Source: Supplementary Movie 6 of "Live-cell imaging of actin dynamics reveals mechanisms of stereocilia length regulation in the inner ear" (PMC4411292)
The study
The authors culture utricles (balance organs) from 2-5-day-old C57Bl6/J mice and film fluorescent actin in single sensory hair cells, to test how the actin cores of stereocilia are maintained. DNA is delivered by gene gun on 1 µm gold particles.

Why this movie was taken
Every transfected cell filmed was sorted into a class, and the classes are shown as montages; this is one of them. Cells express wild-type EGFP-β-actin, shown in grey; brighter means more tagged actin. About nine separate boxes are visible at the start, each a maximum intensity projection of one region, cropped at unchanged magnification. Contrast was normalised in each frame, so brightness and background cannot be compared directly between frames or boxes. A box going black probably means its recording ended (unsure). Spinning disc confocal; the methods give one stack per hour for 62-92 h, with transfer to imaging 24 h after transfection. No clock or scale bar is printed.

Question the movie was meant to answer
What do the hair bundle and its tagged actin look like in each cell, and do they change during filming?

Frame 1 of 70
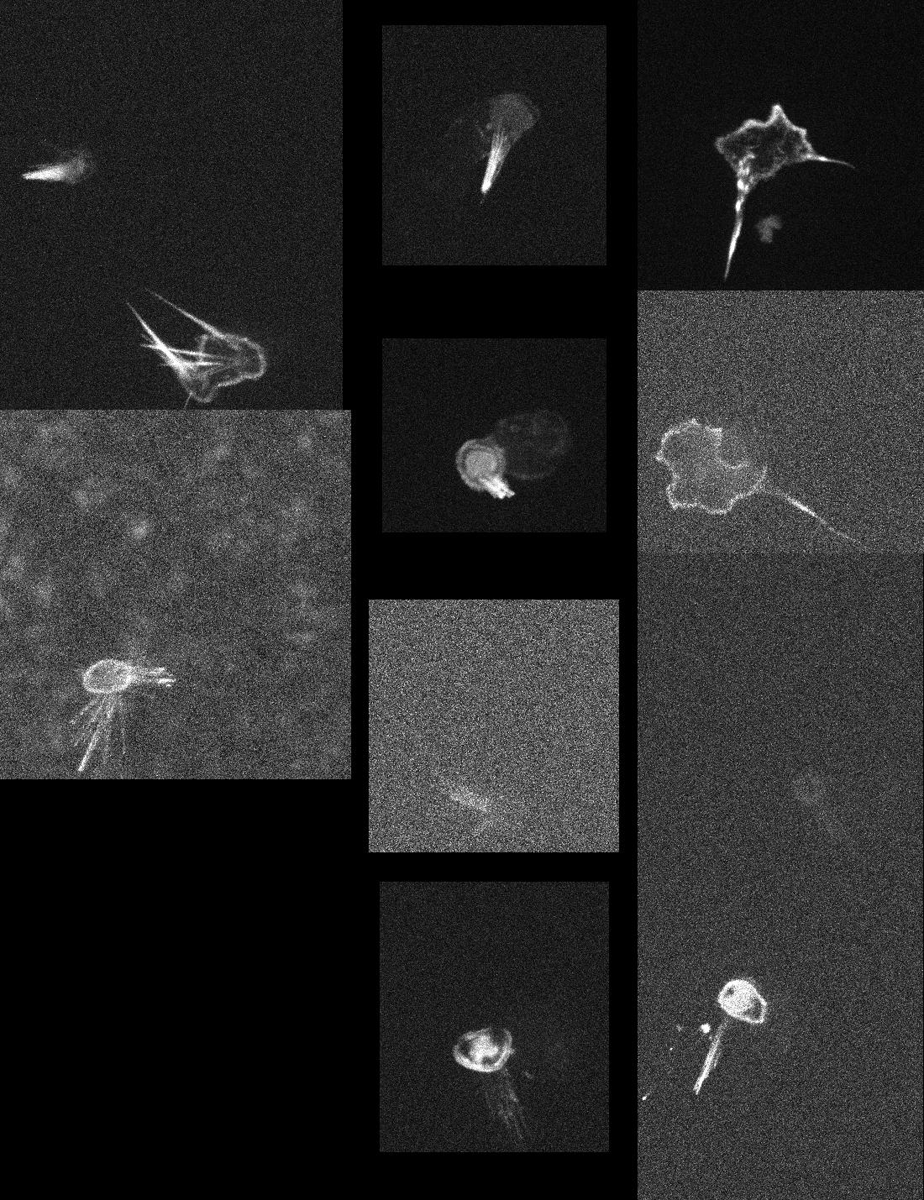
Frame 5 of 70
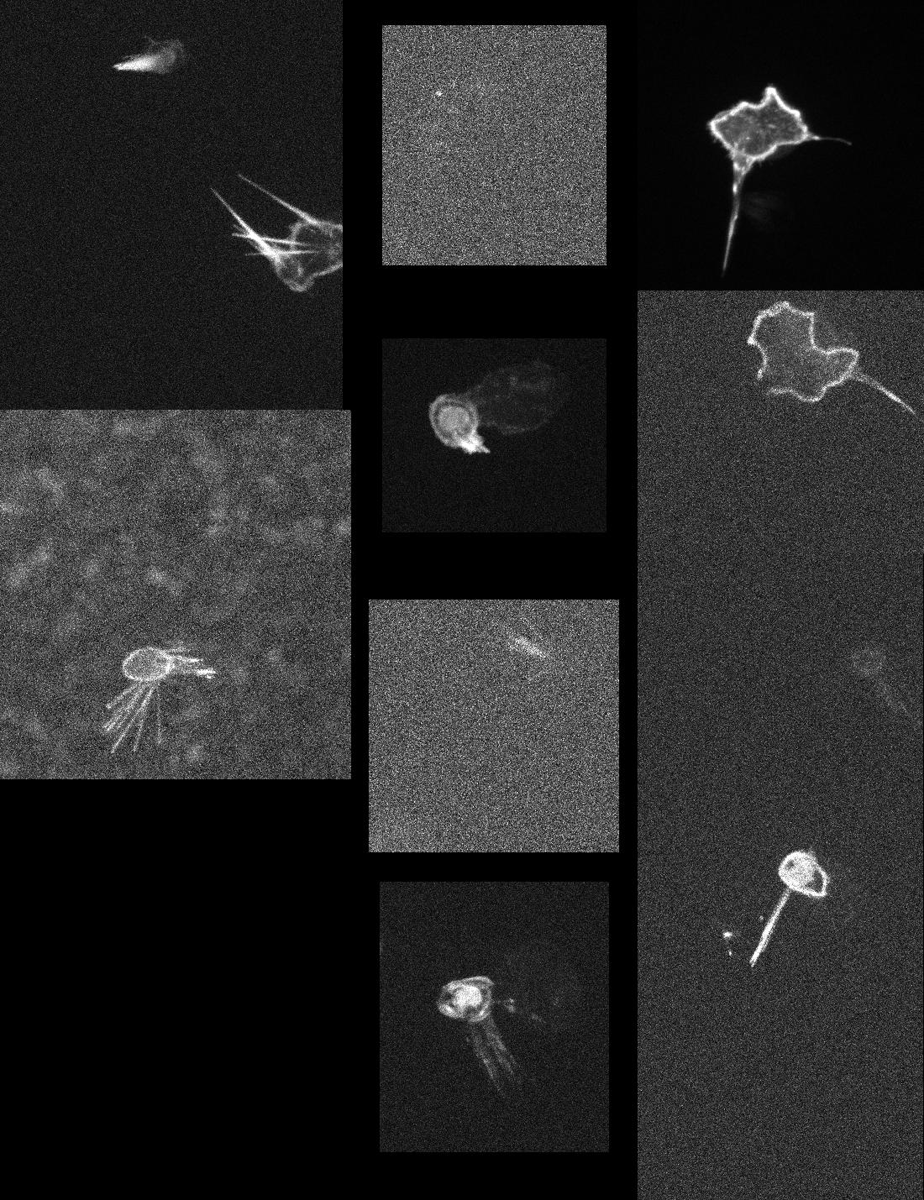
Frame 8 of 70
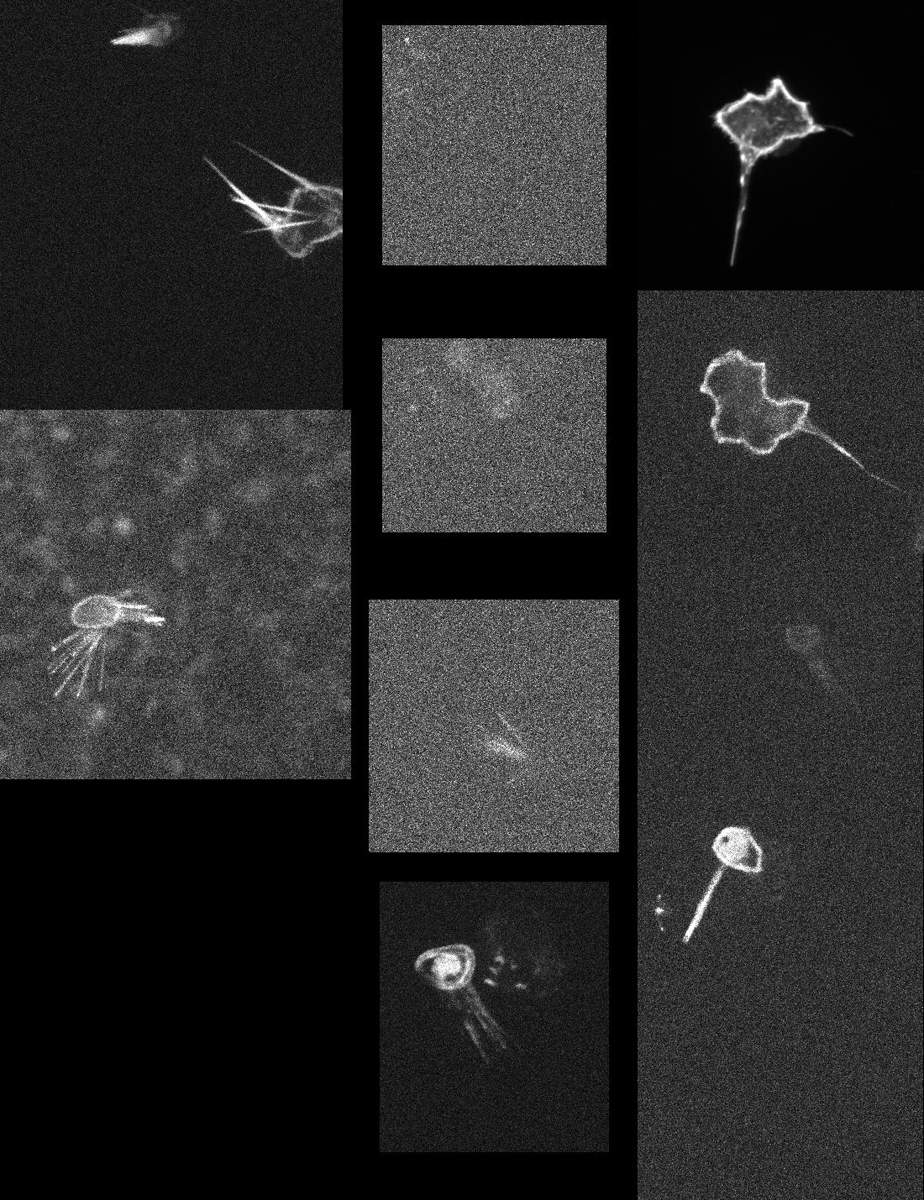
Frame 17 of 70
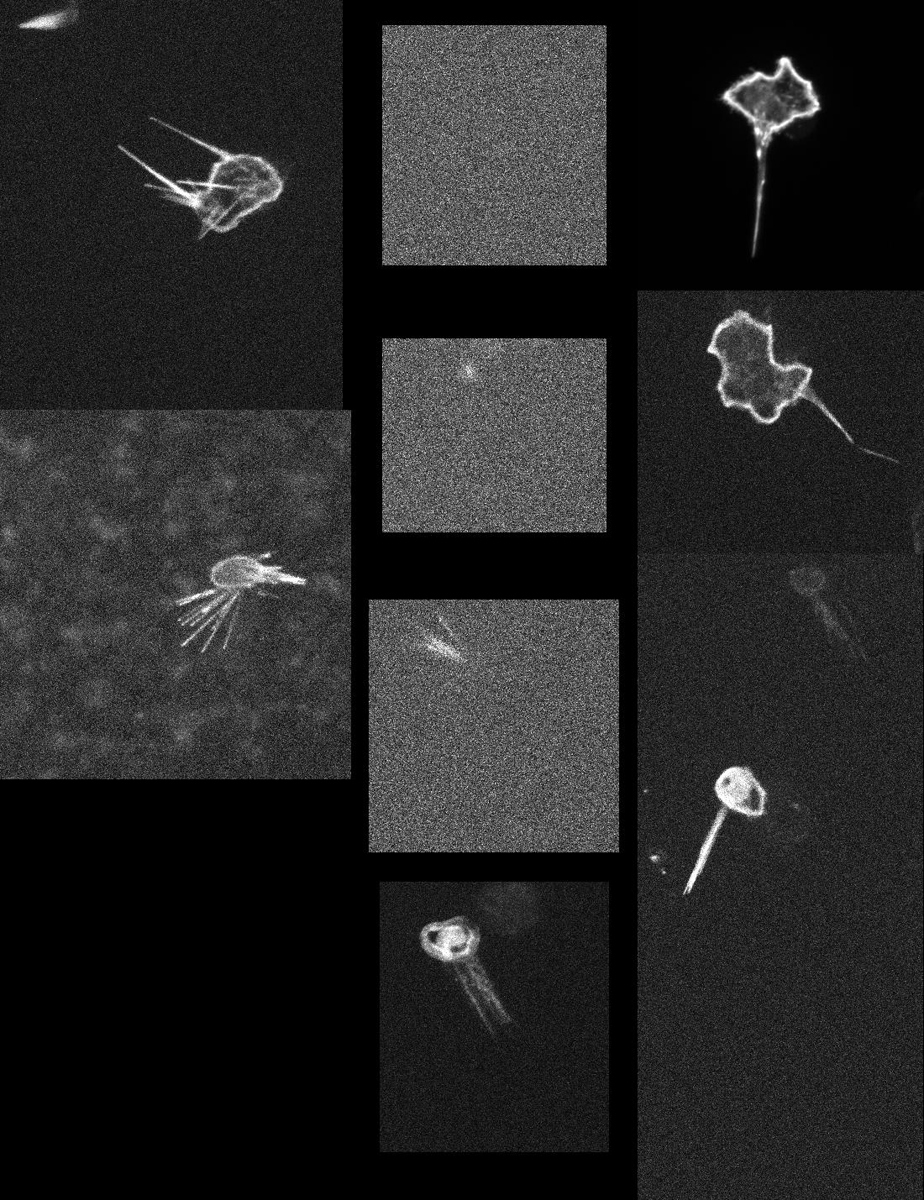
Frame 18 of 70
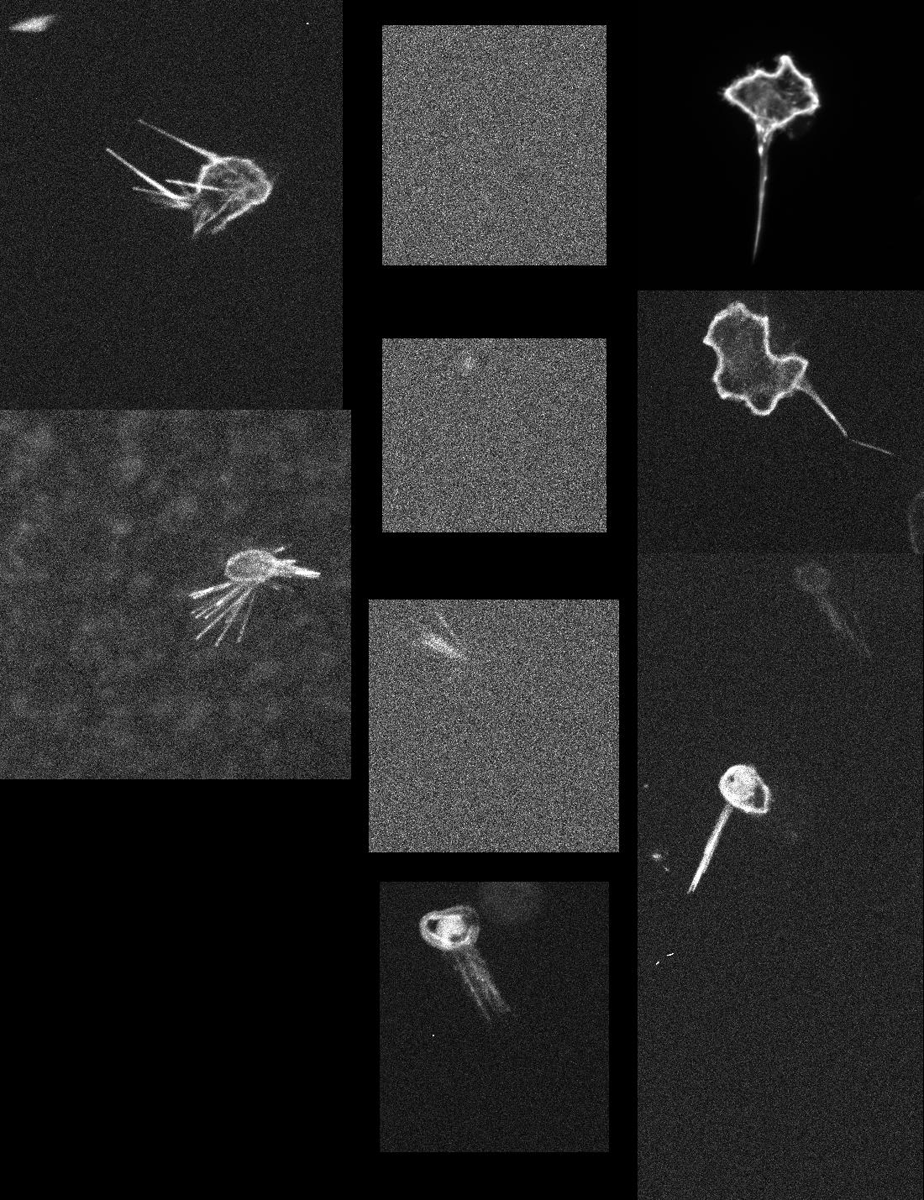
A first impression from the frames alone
A neonatal bundle lengthens by roughly half or more over two days, then stops, while another bundle does not lengthen. Seen: the shaft grows steadily longer at nearly constant angle until about frame 55 and then stops. Its apex does not shorten along the bundle axis. The dim neighbour lengthens on a different schedule, and the lowest middle bundle shows no clear change over frames 10-27. Established: utricular stereocilia are still maturing at this age. Inference: growth with a cell-specific stopping point, which would allow length setting to be followed live in one cell. Slow tilt is the main alternative. The gain depends on where the base is placed.

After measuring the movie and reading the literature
One hair bundle lengthens by half, then stops
In one mouse balance-organ cell the bundle of sensory hairs became about half as long again in the image over some 40 frames and then kept its length for the last 16, probably through real growth of the kind the source paper already describes, although tilting was not fully ruled out.

The test that matters most could not be run: length and tilt measured in the raw z-stacks. What follows rests on projections of one cell.

The hair bundle of the single-shaft cell lengthens in the image. From the apex edge to the tip it goes from 87 to 132 pixels, a gain of 51%; from the apex centre the gain is 43%. Two different threshold rules agree, so contrast scaling does not create it. The gain is near-steady until about frame 45, earlier than the first reader judged, and the length is then flat over frames 48-63. If frames are hourly, as the Methods say, that is some 40 hours of lengthening and 16 without.

Tilt is the main rival. Between frames 4-8 and 39-42 the tip moves 40 pixels. A dim-to-bright step in the shaft moves 3 where uniform stretch predicts 17, and the brightness peak moves 6 where it predicts 22. Two tracked windows also lag, but the window nearest the base moves as stretch predicts. Four of five marks thus favour growth towards the tip and one does not. A comparison of whole profiles goes the other way: seven of nine frame pairs fit a stretch better, possibly because it includes tips of single stereocilia. The time course speeds up and then breaks, which a constant-rate tilt does not fit well, and the apex does not shorten. I put growth as the main cause at about 70%.

The comparison cells are weaker than the finding says. For the dim neighbour, apex plus bundle lengthens by 28%, but part of that is the apex; the bundle itself gains about 7% over frames 25-43 and could not be measured later. Whether it outlasts the bright cell is open. The lowest middle bundle gains 5-9% over frames 11-27, against 19% for the bright cell on the same definition. It lengthens less, but "does not lengthen" is too strong.

Elongation itself is the paper's own result. Figure 1 gives gains of 54-59% in 3D, and Figure 5c shows tips advancing beyond a fixed mark. Three of three trackable bundles in Supplementary Movie 3 also lengthen in projection, though none is clearly flat by frame 62. What remains is a finely sampled curve with a plateau in one cell that the authors set aside as damaged.

A cell-specific stopping point is inference only. The cell was transfected by gene gun and over-expresses actin, and the authors caution that asynchronous elongation may be an artefact. The nearest other case I opened, cochlear stereocilia, lengthens in stages with a stop between them. A set length, poor health and exhausted actin are all untested here.

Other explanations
1) Slow tilt towards the image plane as the main cause: ~20%. Needs about 49 degrees of starting elevation. For: 7 of 9 whole-profile comparisons, the proximal window, and a cell body that comes into view beside the apex. Against: the other four marks, time course, apex extent. Only a constant-rate tilt was fitted; a tilt that speeds up and halts is not excluded.
2) Sliding or straightening of fused stereocilia: ~7%. For: tip gap grows and a thin hair separates late. Against: both tips advance.
3) Contrast scaling or brightening that reveals a hidden tip: ~3%. Against: same gain at two threshold rules; sharp tip from frame 5.
For the stop: damage, light exposure, an obstacle, lack of actin, or a set length. None was tested and the movie cannot separate them.

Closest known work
PMC4411292 (source, opened): nearest. Same culture, probe, elongation and size of gain, with tip addition shown by a photoconverted mark. Left as new: only a finely sampled plateau in one excluded cell. PMC10101650 (opened, passages): cochlear stereocilia lengthen in stages and lengthening of row 1 stops at the start of stage III; different organ, compared between ages. PMC12215623 (opened, passages): live imaging of transfected cochlear cells shows new actin first at tips; over-expression widens stereocilia; concerns widening. PMC6602158 (opened, passages): bundles elongate as hair cells mature, and postnatally added utricular cells mostly have short ones; no single-bundle time course in the passages read. PMC4523390 (Narayanan 2015, cited): could not be opened.

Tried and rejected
Two scripts failed and were redone. Frames with a split apex or broken shaft were dropped from the bright-cell fits. Tip gap is not proof against tilt, since offset bases can change it. Landmark values for frames 58-63 are unreliable (profile changes). Withdrawn from my first version: that the neighbour keeps growing after the stop (only apex plus bundle was measured); that the middle bundle changes by 4% against 26% (the two lengths were defined differently); that internal marks uniformly oppose tilt. Bundle-only length of the neighbour failed after about frame 43. In a check, one Movie 3 box and the left cell of this movie locked onto wrong objects or borders and are not used. No calls were left for Movies 4 and 5, the remaining figures or a further tilt test.

